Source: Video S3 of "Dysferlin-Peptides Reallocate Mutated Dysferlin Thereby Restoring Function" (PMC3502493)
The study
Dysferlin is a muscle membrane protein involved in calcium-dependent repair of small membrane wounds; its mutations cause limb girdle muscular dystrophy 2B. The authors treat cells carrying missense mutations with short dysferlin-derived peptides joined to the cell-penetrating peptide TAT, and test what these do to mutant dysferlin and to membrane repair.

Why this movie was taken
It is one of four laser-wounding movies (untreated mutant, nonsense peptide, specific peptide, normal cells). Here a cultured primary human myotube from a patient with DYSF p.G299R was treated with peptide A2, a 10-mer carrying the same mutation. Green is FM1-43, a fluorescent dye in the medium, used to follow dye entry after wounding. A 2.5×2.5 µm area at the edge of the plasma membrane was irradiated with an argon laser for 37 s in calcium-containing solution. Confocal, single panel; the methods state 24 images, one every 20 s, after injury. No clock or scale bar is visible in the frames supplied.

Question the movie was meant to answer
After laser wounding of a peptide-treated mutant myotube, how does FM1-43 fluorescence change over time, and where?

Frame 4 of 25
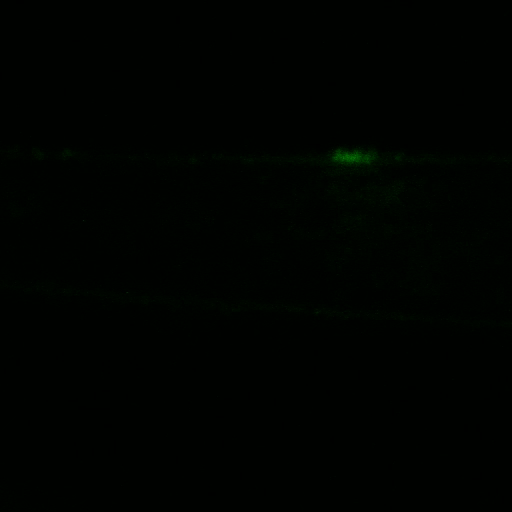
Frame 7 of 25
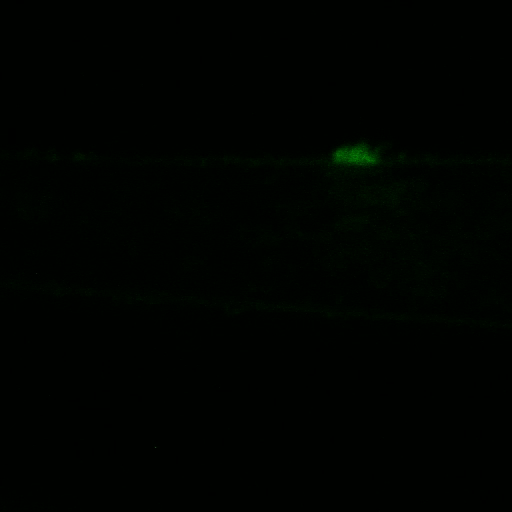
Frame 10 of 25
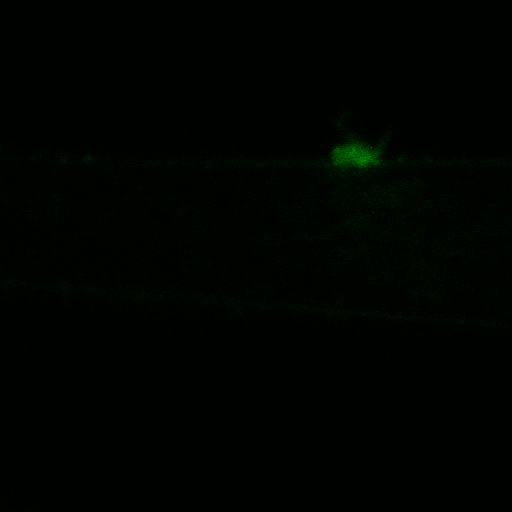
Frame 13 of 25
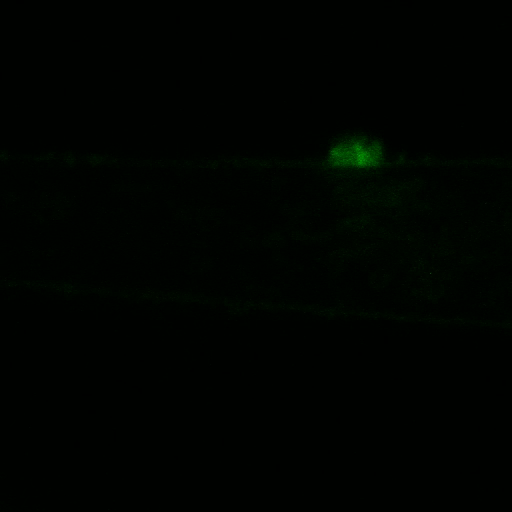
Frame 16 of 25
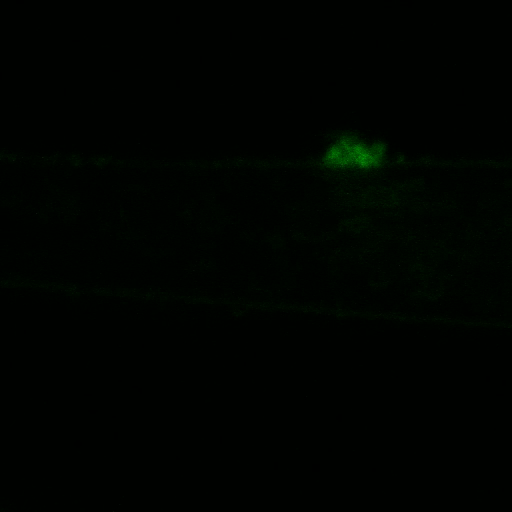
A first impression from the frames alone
Stained membrane builds up almost entirely outward from a nearly fixed footprint, with its inner border held at the cell edge. Seen: the flat patch thickens into a dome, then lobes and a knob, all outside the line of the cell edge. The base widens far less than the height grows, and the haze just inside stays very dim. Known: the vesicle-patch view of dysferlin repair predicts vesicles gathering and fusing at or under the breach; caps and blebs are also described in injured muscle. Inference: the wound may act as a one-way outlet for internal or excess membrane, with a boundary (cytoskeletal rim, annexin scaffold or sealed patch) holding the rest of the cell back. The form of the mass may say more about repair than total dye does. Passive spillage of torn membrane could look the same.

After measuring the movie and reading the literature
Stained membrane piles up outside the muscle wound
After a laser wound, dye-stained membrane builds a growing heap on the outside of this muscle cell while its inner border stays at the cell edge; published work on injured human muscle cells already describes such a heap as the "repair cap".

The cause cannot be tested here: there are no markers, z-stacks, calcium-free medium or fixed-cell controls. What follows concerns one wound in one cell, compared with one movie for each of three other conditions.

The first reader saw stained membrane heap up on the outside of the wound. The pixels bear this out. With the moving cell edge tracked, the signal outside it rises 4.8-fold from frame 6 to 25, against 1.2-fold in the edge band and 1.1-fold just inside. The inner border stays 1-4 pixels inside the edge while the outer one goes from 5 to 23.5 pixels out. Unwounded stretches of the same cell gain at most 2.8k units against 108.6k. Core brightness is flat and nothing saturates.

One part is overstated: the base widens 1.4-fold, and in absolute pixels about as much as the height grows. The inner haze is dim but real.

The other movies narrow the claim. The normal cell builds a similar outward dome, although its inner border is noisy. The untreated mutant sends out hollow blebs while its dense band hardly thickens outward and edges slightly inward. The nonsense-peptide cell makes small knobs whose signal later falls. Compact sustained growth is thus seen in 2 of 4 movies, outward protrusion of some kind in 4 of 4, and a clearly held inner border only in this one. Because two cells protrude outward while dye floods inside, protrusion does not require a boundary shielding the cell. FM1-43 also reveals only membrane the dye can reach, so a sharp inner border may mark the seal itself (inference).

The source paper shows the bulge in Figure 3C up to 120 s but describes and plots only dye influx. Figure 4 concerns a different wounding method.

The structure has since been described. In laser-wounded human myotubes the "cap" is a tangle of membrane and filaments outside the original sarcolemma, read as excess membrane awaiting removal; FM1-43-stained filaments are mentioned and no inward invagination was seen (PMC7409186). A companion study places it beyond the initial sarcolemma (PMC8877144), and mouse fibres show blebs from the cap (PMC9431694).

The best reading is the known repair cap (about 70%), with laser-driven spillage or blebbing as main rival (about 25%). Whether the peptide restores a compact cap in mutant cells is a lead resting on one cell per condition.

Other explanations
(1) Passive blebbing or spillage of torn or heat-damaged membrane after 37 s of laser exposure: about 25% as main cause, and a likely contributor. For: S1, with high dye influx, makes hollow outward blebs. Against: in S3 and S4 the mass is compact, attached and growing to the last frame. Not excluded.
(2) Dye-access bias: FM1-43 lights only membrane the dye reaches, so vesicles under a sealed patch would be dark and the inner border may mark the seal. For: inner haze levels off by about frame 15 while the outside keeps brightening. Against: does not itself produce outward growth. About 50% that it sharpens the border; compatible with a cap.
(3) Brightening of a fixed blurred patch: rejected; core peak is 75-95 from frame 4 on while the outer border moves over 12 px.
(4) Drift, focus or general edge staining: <5%; edge motion was corrected twice and unwounded stretches gain at most 2.8k against 108.6k.

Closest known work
Nearest: PMC7409186 (opened): laser-wounded human LHCN myotubes; cap on the exterior surface, TEM of disorganised membrane and filament tangles outside, vesicles at the base, read as excess membrane for elimination; FM1-43-stained filaments noted; no inward invagination. Differs: healthy line, AnxA6-GFP and CLEM, no two-sided growth curve, no dysferlin mutant or peptide.
PMC8877144 (opened): human myotubes; cap beyond the initial sarcolemma, AnxA4/A6 in a structure protruding outside, AnxA2 staying inside.
PMC9431694 (opened): mouse fibres; A6 blebs from the cap, clearance zone beneath.
PMC5031802 (opened): zebrafish patch removed by macrophages; PS sorting needs dysferlin.
PMC6491720: ESCRT-III repair, abstract only.
Left as new: only the two-sided FM1-43 growth curve in one peptide-treated mutant cell.

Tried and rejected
Dropped: my earlier count that outward growth repeats in 3 of 3 other movies. With half-maximum borders only S4 repeats it as sustained dense growth. The first S2 edge finder failed (row 187); tracking still jumps about 6 px at frame 9 and one shoulder fails at frame 6, so S2 rests mainly on images. In S1 the 4-16 px inner band rose from 38k to 81k, against an inner border held in general; part is the wound sinking below the line between its flanks, but 1-2 px remain against the shoulders. S4 drifts more than 10 px, so its border is approximate. A barrier special to the treated cell is not supported. Searches found no identical measurement.

